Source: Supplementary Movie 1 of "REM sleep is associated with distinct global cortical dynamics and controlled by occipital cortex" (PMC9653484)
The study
The authors image calcium over the whole dorsal cortex of head-fixed mice trained to sleep under a microscope, score wake, NREM and REM sleep from EEG and EMG, and test by optogenetics whether cortical activity affects sleep states.

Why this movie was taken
It introduces the imaging method and its control. The mouse is Thy1-GCaMP6s (calcium indicator in cortical pyramidal neurons), imaged in widefield through its intact, transparent skull during the sleep-wake cycle, with no external stimulus. Left panel: 470 nm excitation, which excites GCaMP. Right panel: 405 nm excitation, used as a control; the method alternates the two lights. Both show the dorsal cortex; front and back are not labelled. Colour is presumably fluorescence change (ΔF/F0), from blue to yellow on a colour bar without numbers. Blood vessels were not masked. Images were acquired at 2.5 Hz and apparently replayed at ten times real speed. No clock, scale bar or sleep-state label is visible in the two frames checked.

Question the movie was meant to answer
How does the signal across the dorsal cortex behave over time under 470 nm excitation, and how does it compare with the 405 nm control?

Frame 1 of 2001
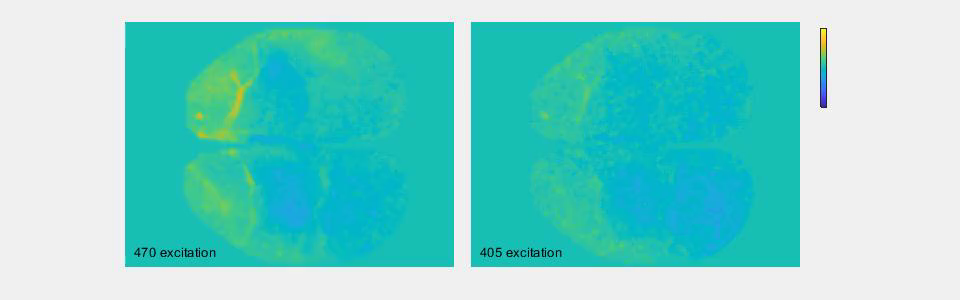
The dorsal cortex lies as two hemispheres either side of the midline, seen through the intact skull. Its pyramidal neurons carry GCaMP6s: when they spike, calcium enters and the indicator brightens under 470 nm light, then fades over roughly a second or more. Each point therefore sums many cell bodies, dendrites and axons, and at 2.5 Hz reports slow population activity rather than spikes. Thalamic input, long-range cortical and callosal connections, and neuromodulators that change across wake, NREM and REM sleep shape this activity. The movie asks how it evolves without stimulation, and how much survives comparison with 405 nm, where GCaMP emission depends little on calcium but blood volume, oxygenation and movement still act.

At this moment the cortex shows modest, regional differences. Under 470 nm, signal is raised at the narrower end (probably frontal) of both hemispheres and lowered in a neighbouring band, roughly mirrored across the midline, as linked activity would produce. However, 405 nm shows a weaker version of the raised end and a low signal elsewhere, so part of the pattern is probably haemodynamic. The branching raised streaks follow vessels, suggesting altered blood absorption or slight displacement rather than neuronal firing. One frame cannot reveal the sleep state.

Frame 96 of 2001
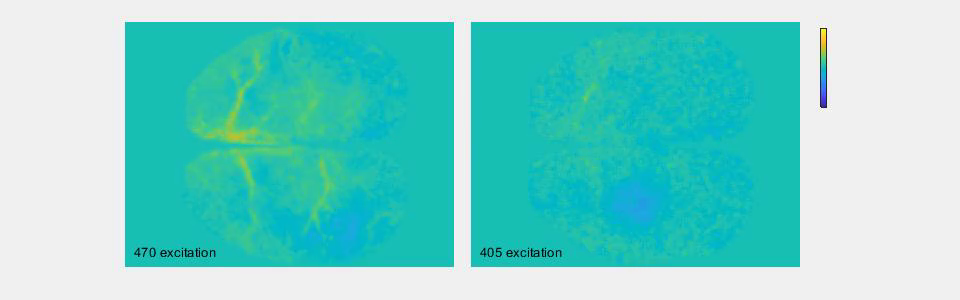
Pyramidal neurons across both hemispheres join a broad calcium event with no stimulus given, then return to smaller regional patterns. The event lasts roughly 6-8 s (about frames 13-29): it brightens first along the midline, flares in one central patch (perhaps sensorimotor cortex) at frame 17, then covers most of both hemispheres. By frame 49 one hemisphere is below baseline. A shorter broad rise follows at frame 61, then paired frontal patches (frames 77-81) and a lateral strip in one hemisphere; these too have subsided by frame 96. Recurrent and callosal connections probably help recruit both sides; the lopsided flare may reflect one-sided sensory or motor drive.

The central patches dim at 405 nm while 470 nm rises, deepest at frame 21 in mid-event and still deep at frame 33 after calcium falls. Extra blood absorption would dim both, so calcium must drive the 470 nm rise there, and vessel dilation that outlasts it probably makes the dip, though calcium-bound GCaMP may also dim at 405 nm. The midline and large vessels instead brighten at both wavelengths, so vessel changes or movement contribute to that part. During the frontal event 405 nm stays nearly flat, further support for calcium.

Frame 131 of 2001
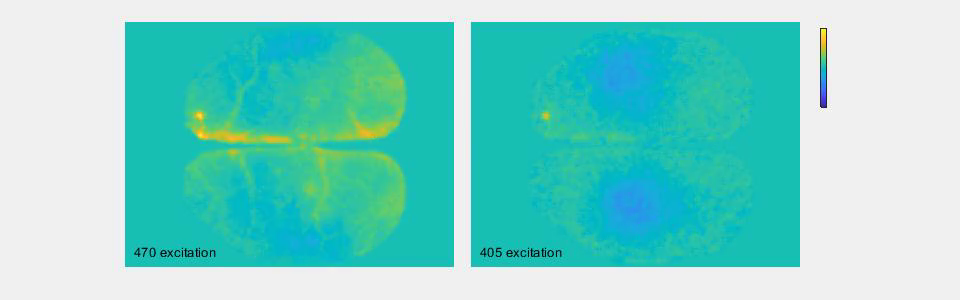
Pyramidal neurons across both hemispheres join a second and stronger broad calcium event. Calcium is still near baseline at frame 97, but by frame 101 nearly the whole surface is raised, most along the midline and central cortex, and it peaks near frame 109. It retreats to paired central patches, including the site of the earlier one-sided flare, and is gone by about frame 129. If each movie frame is one acquired image, the rise takes about 5 s, most of it within the first 2 s, and the fall about 9 s. That outlasts GCaMP6s decay from brief firing, implying sustained or repeated activity. In other mouse studies, movement and arousal recruit cortex this broadly through motor, sensory and neuromodulatory inputs, and cholinergic and noradrenergic axons over the dorsal cortex track arousal and movement (PMC10238096); that is probable here, but unproven without EEG or EMG.

At 405 nm, both central patches darken by the peak, are deepest near frame 121 and stay dark after calcium falls, favouring lingering vessel dilation over calcium-dependent dimming alone. That blood absorption probably deepens the final 470 nm trough in these patches. The midline and a frontal spot brighten at both wavelengths, so vessel changes or movement contribute there.

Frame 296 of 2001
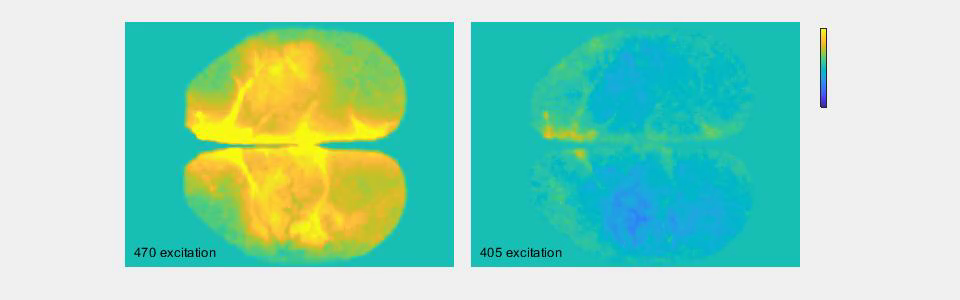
Pyramidal neurons repeat the broad calcium event twice, with smaller, shorter events between. The paired central patches first stay below baseline for about 13 s. Frontal and lateral bands then rise, and at frame 185 paired frontolateral patches (perhaps orofacial motor areas) are active alone while posteromedial cortex is low. About 11 s later both hemispheres are active, most strongly in the central patches (frames 209-217). Frontolateral patches flash again at frame 233, and at frame 241 nearly all cortex drops below baseline, for no more than about 3 s. A modest event precedes the broad one that is under way by frame 296. The three large peaks, near frames 109, 213 and 297, are about 42 and 34 s apart. Bright midline and vessels with mirrored central activity resemble the wake segment of a labelled recording from the same study, so movements or arousals while awake are the likeliest cause, unproven without EEG and EMG.

At 405 nm the central patches dim with each broad event, deeper in one hemisphere, consistent with local vessel dilation. They have largely recovered at frame 241, so local blood absorption there does not explain the brief trough, which probably reflects reduced firing. Frontal midline and vessels again brighten at both wavelengths, so there calcium is not the only source.

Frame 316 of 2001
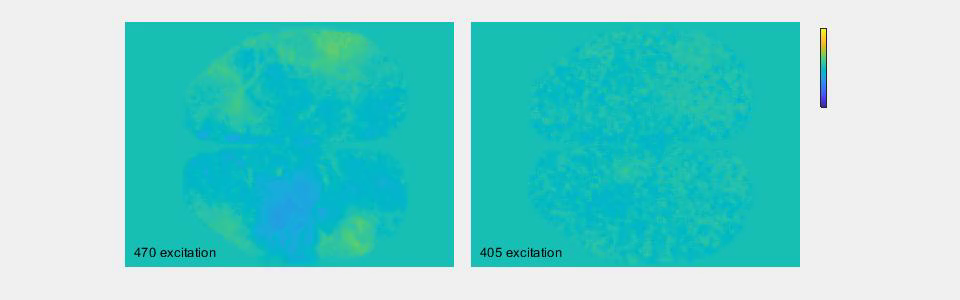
Pyramidal neurons end the cortex-wide event in stages. Over about 8 s, calcium falls first along the midline, including the vessel-aligned signal. Paired central patches and posterior cortex are still raised at frame 309, but within about 1.6 s both patches drop below baseline. That speed suits an abrupt stop in sustained firing followed by GCaMP6s decay. The quiet is then deepest in one hemisphere's central patch, while small lateral and posterolateral areas stay weakly active, so regions leave the event separately.

The 405 nm dip becomes deeper and more even between hemispheres by frame 303, when calcium is already falling; this lag favours delayed vessel dilation over dimming by calcium-bound GCaMP alone. It has almost gone by frame 313 and is flat at frame 316, yet the 470 nm trough is deepening. Contrary to my frame 131 reading, lingering blood absorption is not needed for such a trough; reduced firing probably dominates here, although 405 nm may not track haemodynamic effects at 470 nm exactly.

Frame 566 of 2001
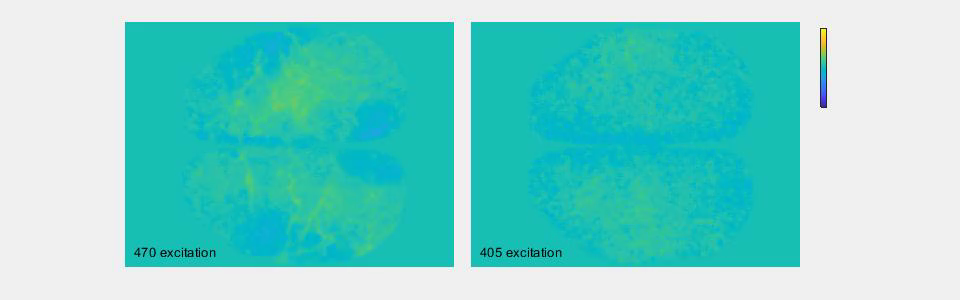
Pyramidal neurons switch from long, cortex-wide events to short bursts that change place every second or two. After an early quiet, paired frontolateral patches flash (frames 325, 345-349). Large bursts then recruit posterior and central cortex (frame 369), central cortex (frames 421 and 453), central and posterior cortex (frames 485-489) and posterior cortex (frame 513). Most last under about 3 s and drop back to or below baseline by the next look 1.6 s later. The paired posteromedial areas (probably retrosplenial or medial visual cortex) repeatedly fall below baseline while frontal or central cortex is active. Near-global quiet comes abruptly at frame 517 and again at 537; by frame 566 central cortex is modestly active and the posteromedial pair low. Nearly every pattern is mirrored, so callosal links or shared thalamic drive probably bind the two sides. The loss of the bright midline and the brief mirrored bursts match a segment labelled NREM in another recording from this study, where local populations would be expected to alternate between firing and silence; NREM is therefore probable but not measured here.

At 405 nm the large central dips of the broad events largely stop, and central cortex more often brightens slightly. The 405 nm map keeps almost the same field average throughout, as if that average had been subtracted, so it can test regional blood changes but not a uniform one. Vessel-aligned streaks now brighten mainly at 470 nm, so nearby calcium signal probably contributes to them.

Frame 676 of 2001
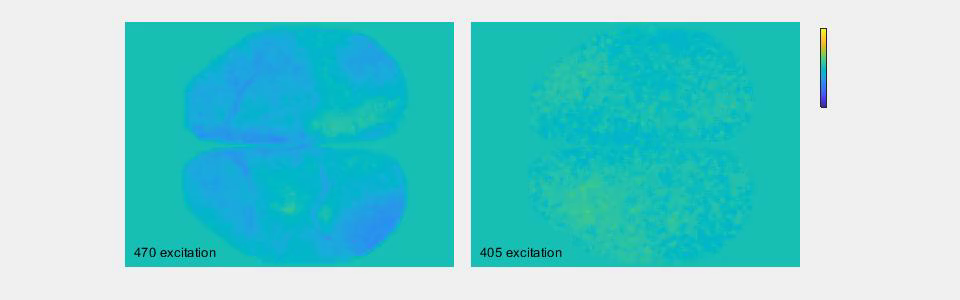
Pyramidal neurons hold one broad event for several seconds, then hand activity between smaller networks in short bursts. From frame 585 to 597 most of both hemispheres is active, about 5 s, longer than the bursts around it; by frame 601 frontolateral and central cortex is below baseline. The paired posteromedial areas that stayed low at frame 566 then become the most active cortex for about 5 s (frames 613-625), with central cortex near or below baseline. By frame 629 frontolateral cortex has taken over, and at frame 645 central and lateral cortex. Quiet is widespread at frame 657; the posteromedial pair flickers at 661, and at frame 669 posterior cortex fires strongly in both hemispheres, more in one. That has collapsed within about 2 s, leaving only weak, uneven activity at frame 676.

The retrosplenial-visual and sensorimotor networks thus take turns; callosal and thalamic input probably binds each pair. In recordings labelled NREM from this study, short posteromedial bursts also appear, so such an episode need not mean REM sleep.

At 405 nm the posteromedial pair dims slightly at frame 617 while 470 nm is raised there, so calcium drives the rise and vessel dilation may accompany it. Vessel-aligned streaks now dim mainly at 470 nm, arguing against movement as their main cause.

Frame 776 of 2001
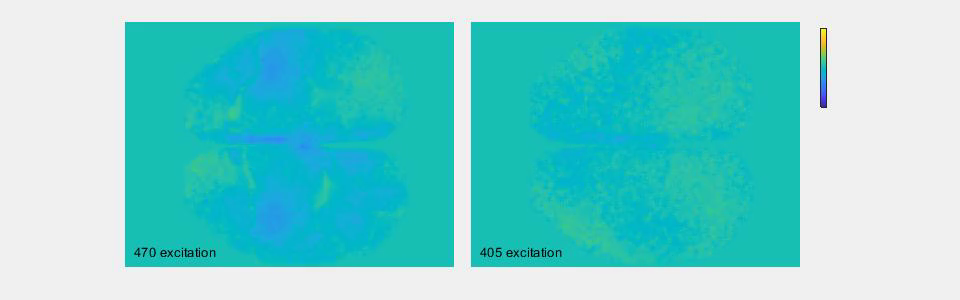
Pyramidal neurons fall into near-uniform quiet across both hemispheres, then build through small networks to new broad bursts. The deepest quiet, at frame 693, lasts no more than about 3 s, although most cortex stays low from about frame 677 to 705. Calcium returns weakly in paired frontolateral crescents (frame 709), then in posterior cortex, while the posteromedial pair flickers around baseline. At frame 757 nearly all cortex is active; within about 2 s only frontolateral patches remain. Another event follows at frames 765-773, ending with strong frontal, central and lateral activity while the posteromedial pair is below baseline. By frame 776, under 2 s after that peak, it has gone and paired central patches are the lowest cortex. So fast a loss suggests firing stopped nearly at once, with GCaMP6s decay setting the remaining slope. Callosal coupling or shared thalamic drive probably keeps most steps mirrored.

At 405 nm the trough has no strong regional counterpart, which favours reduced firing, although a uniform blood change might not show in this control. The midline stays low at both wavelengths, probably from sinus blood. Vessel streaks are darkened at both around frame 709, so blood also affects them and not only nearby calcium.

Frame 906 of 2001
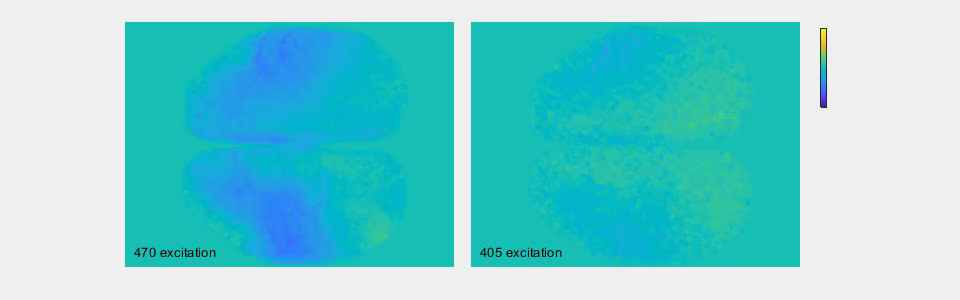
Pyramidal neurons produce one strong broad event, then a run of shorter regional bursts, and finally shut down frontal and central cortex. At frames 789-793 calcium rises first over posterior and central cortex and then over nearly everything; by frame 797 it is close to baseline. Bursts follow at frames 801-817, strongest in frontal and lateral cortex, and by frame 841 frontal and lateral cortex surrounds less active central cortex in one hemisphere. At 405 nm that gap shows no dip, so blood absorption probably does not create it. Lateral and posterior cortex fires at frame 849, posterior cortex at 869, and frontolateral cortex at 877; posterior cortex is then low at 893. By frame 906 a deep, mirrored frontal-central trough spares posterior cortex. Frontal and posterior networks thus trade places every few seconds, with callosal links and shared thalamic or neuromodulatory input probably coordinating both sides.

One posterior region dims at 405 nm around frame 817, soon after weak calcium activity there, suggesting one-sided vessel dilation. A central 405 nm dip peaks in one hemisphere at frame 885, about 3 s after frontal and lateral activity, and weakens by frame 906 while the 470 nm trough deepens. Blood absorption may therefore contribute, but reduced firing probably dominates.

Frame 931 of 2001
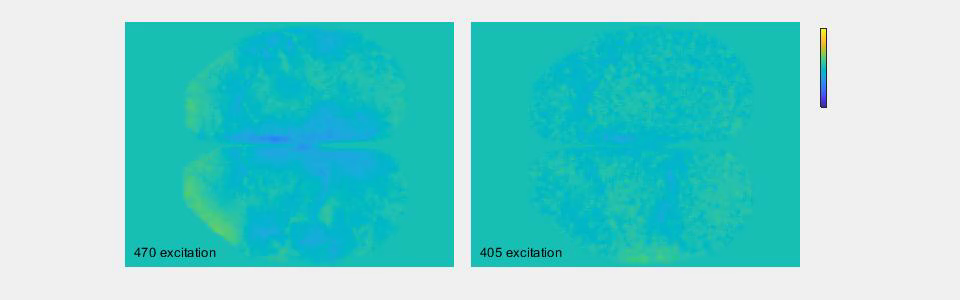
Pyramidal networks switch from posterior to frontal cortex in about 2 s. Within 3 s of the deep trough, calcium climbs over posterior cortex (probably visual areas) in both hemispheres, more strongly in one, and spreads forward beside the midline while the central patches stay low. By frame 919 posterior and medial cortex is below baseline and paired frontolateral crescents are active. Small frontal patches had already risen and subsided by frame 914, so this does not look like one wave sweeping forward. Separate networks, each callosally linked, probably take turns as thalamic or neuromodulatory drive shifts. So fast a posterior loss suggests firing stopped nearly at once, leaving GCaMP6s to decay. By frame 931 only the frontal edges remain raised, while the posteromedial pair stays low.

At 405 nm the central dip disappears by frame 913. About 1.6 s after the posterior rise, central and posterior cortex dims slightly, more in the hemisphere that was more active, consistent with a small delayed vessel dilation; this is too weak to explain the 470 nm reversal, so calcium dominates. A vessel-like strip stays dim at both wavelengths, consistent with blood absorption; late lateral brightening at 405 nm lacks a comparable 470 nm rise, so it is probably not calcium.

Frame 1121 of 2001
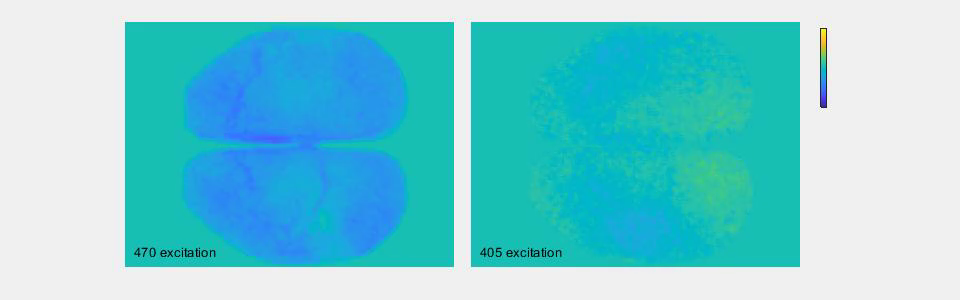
Pyramidal neurons alternate between frontal and posterior networks in short bursts, with a few cortex-wide peaks, then fall quiet almost uniformly. Most cortex is raised from about frame 961 to 973, strongest in frontal and central areas; posterior cortex leads at frames 985 and 993 and frontal cortex at 1029. Central cortex bursts at frame 1041, and at frame 1057 nearly everything is high except frontal cortex, one of the strongest moments so far. Posteromedial cortex is below baseline within 2 s, frontolateral patches flash at 1065, and a second broad burst fills frames 1069-1073. Between bursts calcium returns to or below baseline, so these are separate brief events. From frame 1077 cortex is mostly quiet, with small shifts, and at frame 1121 it drops within 2 s to near-uniform low signal. Shared thalamic or neuromodulatory drive probably unites, then releases, these callosally linked networks. The tempo still resembles labelled NREM recordings from this study.

At the frame 1057 peak 405 nm is nearly flat, so calcium dominates. More generally a region dims slightly at 405 nm about 1.6 s after its burst, consistent with delayed vessel dilation. At frame 1121 a lateral dip and a posterior brightening offset each other around a nearly unchanged average, so the brightening is weak evidence about the trough; reduced firing remains the likeliest cause.

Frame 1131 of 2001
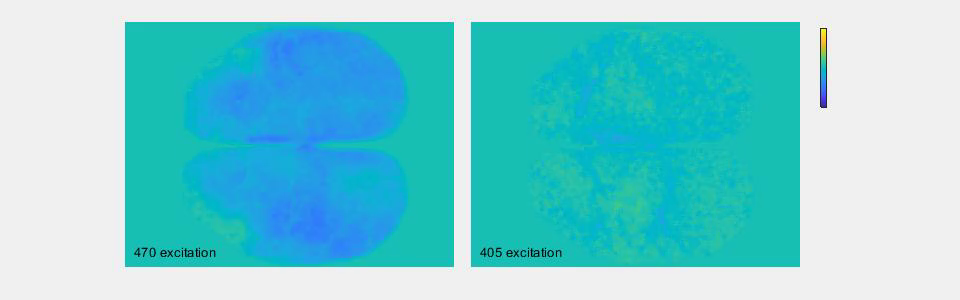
Pyramidal neurons make a brief, partial recovery that fails to grow into another broad event. About 1 s after the uniform trough, calcium has risen in paired frontolateral crescents and, more weakly, in medial posterior cortex of both hemispheres, which only reaches about baseline. Within another 1.6 s the posterior rise has largely collapsed and the crescents are fading; by frame 1131 the crescents linger near baseline and central-to-lateral cortex in one hemisphere is among the quietest. This suits a short burst followed by GCaMP6s decay. Frontal and posterior networks, earlier seen taking turns, rise together here, perhaps through a brief shared input that recurrent excitation does not sustain.

At 405 nm no crescents appear, so calcium drives them. The lateral dip and posterior brightening have largely faded by frame 1125. No clear lateral burst came before that dip, so delayed vessel dilation is not an obvious cause and it stays unexplained. Faint vessel-like lines then darken, probably from blood absorption.

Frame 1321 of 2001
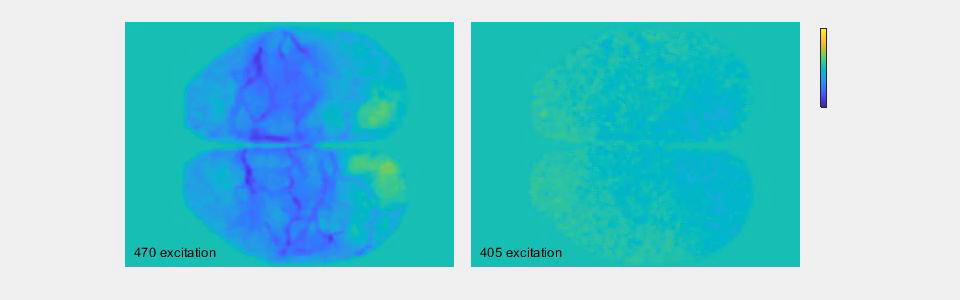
Pyramidal neurons leave the regime of short alternating bursts and settle into sustained posteromedial activity. One strong burst takes in central and posterior cortex at frame 1157, with near-baseline signal 1.6 s before and after; frontolateral (frame 1169), posteromedial (frame 1185) and central networks then take turns. From about frame 1237 the paired posteromedial areas (probably retrosplenial and medial visual cortex) stay above central cortex at every look. They become intensely active at frame 1249 and remain so until about frame 1305, over 22 s, extending forward beside the midline and joined by most posterior cortex at frames 1257 and 1281. Patches of central cortex join at frames 1293-1305, and by frame 1321 only the posterior patches stand above a deep frontal-central trough crossed by dark vessels. Movies labelled REM in this study show the same pattern, sustained retrosplenial and occipital activity with dark vessels over quieter frontal cortex, so REM sleep probably begins here, though no EEG or EMG is shown.

At 405 nm the posteromedial pair dims slowly, deepest around frame 1289, so calcium drives the rise. Arterioles in other mice dilate over tens of seconds in REM sleep (PMC7758068), which fits this slow dip. The dark vessel lines of frame 1321 lack a clear 405 nm match, so blood volume alone may not explain them.

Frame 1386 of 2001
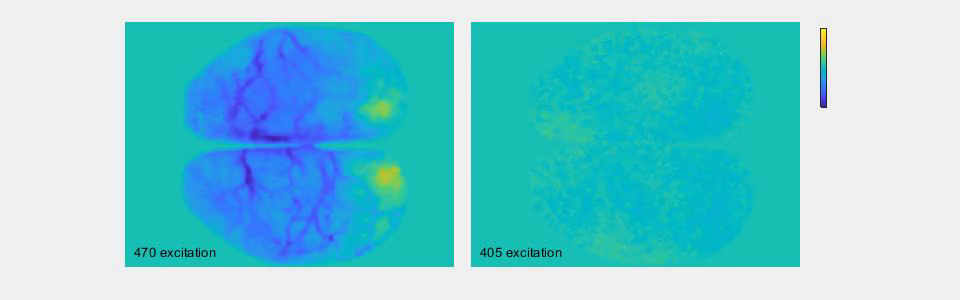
Posteromedial pyramidal networks switch on and off in bursts while frontal and central cortex stays mostly far below baseline. A posterior burst at frame 1325 gives way to a deep trough that bottoms at frame 1337, when even posterior cortex is low. The paired posteromedial foci return by 1341 and weaken through 1353. At frame 1369 patchy frontal, central and posterior cortex rises together, and posterior cortex then strengthens through 1373-1377; this lasts at least 3 s, and by 1386 only posteromedial foci stand out above a deep trough. Throughout, posteromedial cortex stays above central cortex. Recurrent and callosal excitation probably reignites the pair, with shared thalamic or brainstem-driven input briefly recruiting the rest. In labelled REM recordings from this study posterior bursts also wax and wane and sometimes spread forward, so the frontal recruitment does not require an arousal; REM remains the likeliest state.

At 405 nm posterior dimming weakens through the interval and the burst has no matching rise, so calcium dominates it. Vessel lines darken at 470 nm with little change at 405 nm. Haemoglobin absorbs 405 nm light strongly, so blood volume alone fits poorly; light near 490 nm is more sensitive to oxygenated haemoglobin (PMC5003860), so richer oxygenation of vessel blood is a possible, untested cause.

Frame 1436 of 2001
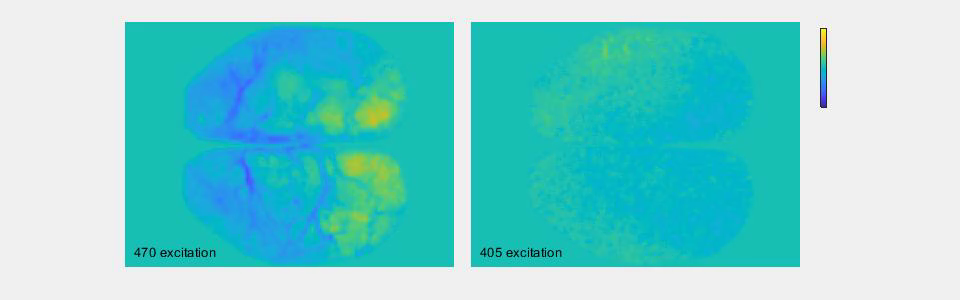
Posterior pyramidal networks fire in separate bursts while far-frontal cortex stays suppressed. The posteromedial foci fade, and nearly all cortex is quiet by frame 1403. About 3 s later posterior cortex (probably visual and retrosplenial) is strongly active in both hemispheres, with patchy central recruitment, greater in one. By frame 1419, another 3 s on, this has collapsed, fast enough to suggest that firing stopped soon after the peak and GCaMP6s then decayed. Posterior foci return weakly, then rebuild by frame 1436 into a burst with nearly the same layout. Recurrent and callosal excitation probably reassembles this network, with thalamic or brainstem-driven input as a possible trigger. The posterior lead has now lasted about 80 s, and the midline shows none of the brightening seen in a labelled wake segment from this study, so REM is far likelier than quiet wakefulness, though EEG and EMG would be needed to confirm it.

At 405 nm posterior cortex is slightly dim, so calcium drives the bursts. Lateral 405 nm brightening lacks a matching 470 nm rise and is probably not calcium. Major vessels stay darker than neighbouring cortex through bursts and troughs alike, suggesting a slower vascular effect beneath the calcium changes.

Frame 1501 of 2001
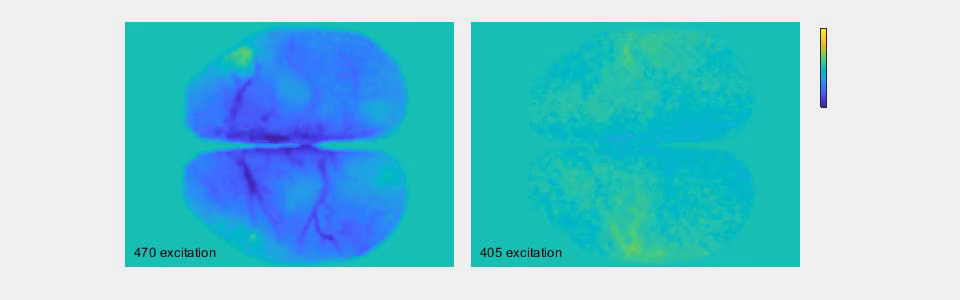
Posterior pyramidal networks burst twice in quick succession, then the whole cortex falls into a deep trough. After the posterior burst fades, paired frontal patches activate weakly for a moment (frames 1445-1449). The posteromedial foci return, strengthen by frame 1469, and at frame 1473 activity spreads forward from them over posterior and central cortex. It collapses within 2 s; at frame 1481 a second burst takes in most cortex, with the frontal and posterior areas of one hemisphere strongest, and is gone by 1485 except for frontal patches. Shared thalamic or brainstem-driven input probably recruits the rest, since posterior bursts alone usually stayed local. Calcium then sinks across the cortex by frame 1497 and stays low at 1501, deepest beside the midline; one frontolateral patch flickers on at 1501, perhaps through one-sided drive. Posteromedial cortex remains higher than central cortex even in the trough, so the REM-like pattern probably continues rather than ending here.

At 405 nm the bursts are nearly flat, so calcium drives them. Lateral 405 nm brightening during the trough argues against a local blood increase there; a uniform one cannot be excluded. Vessel lines stay darker than neighbouring cortex but rise and sink with it, so a slow vascular effect is not their only influence.

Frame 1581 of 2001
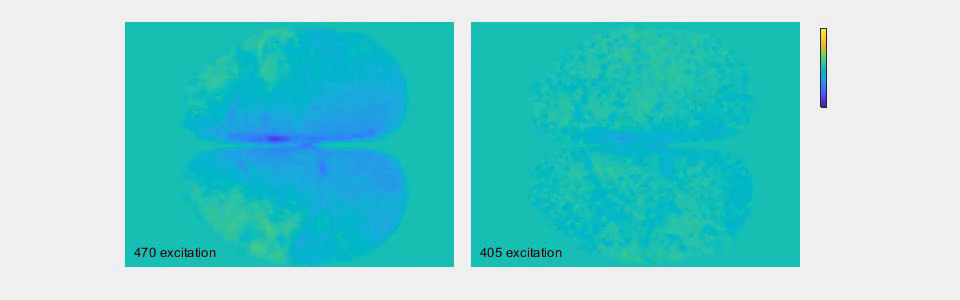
Posterior pyramidal networks burst again out of the trough, then lose their lead as the whole cortex drops to the lowest level so far. By frame 1513, about 5 s on, calcium is raised in patches, and by frames 1521-1525 posterior and central patches are active in both hemispheres, posterior cortex most, stronger in one. Only posterior foci stand out at frame 1541. Signal then sinks, and at frame 1557 nearly all cortex is almost at the bottom of the scale, posteromedial areas as low as central cortex for the first time in over two minutes. A partial rebound comes within 2 s, followed by smooth recovery over about 8 s, ending with paired frontolateral crescents while posterior-medial cortex stays low. Losing the posterior lead, together with fading of the sharply dark vessel lines, probably marks the end of the REM-like episode. In other mice, arterioles constrict on the brief awakening that follows REM sleep (PMC9941497); slowly returning background drive and changing blood absorption could both shape this recovery, which no EEG or EMG dates here.

At 405 nm, posterior cortex and the midline dim around the frame 1557 trough, so blood absorption probably deepens it there, while frontal and lateral cortex brightens. Since the 405 nm average hardly moves, that brightening may partly be the counterpart of the posterior dip.

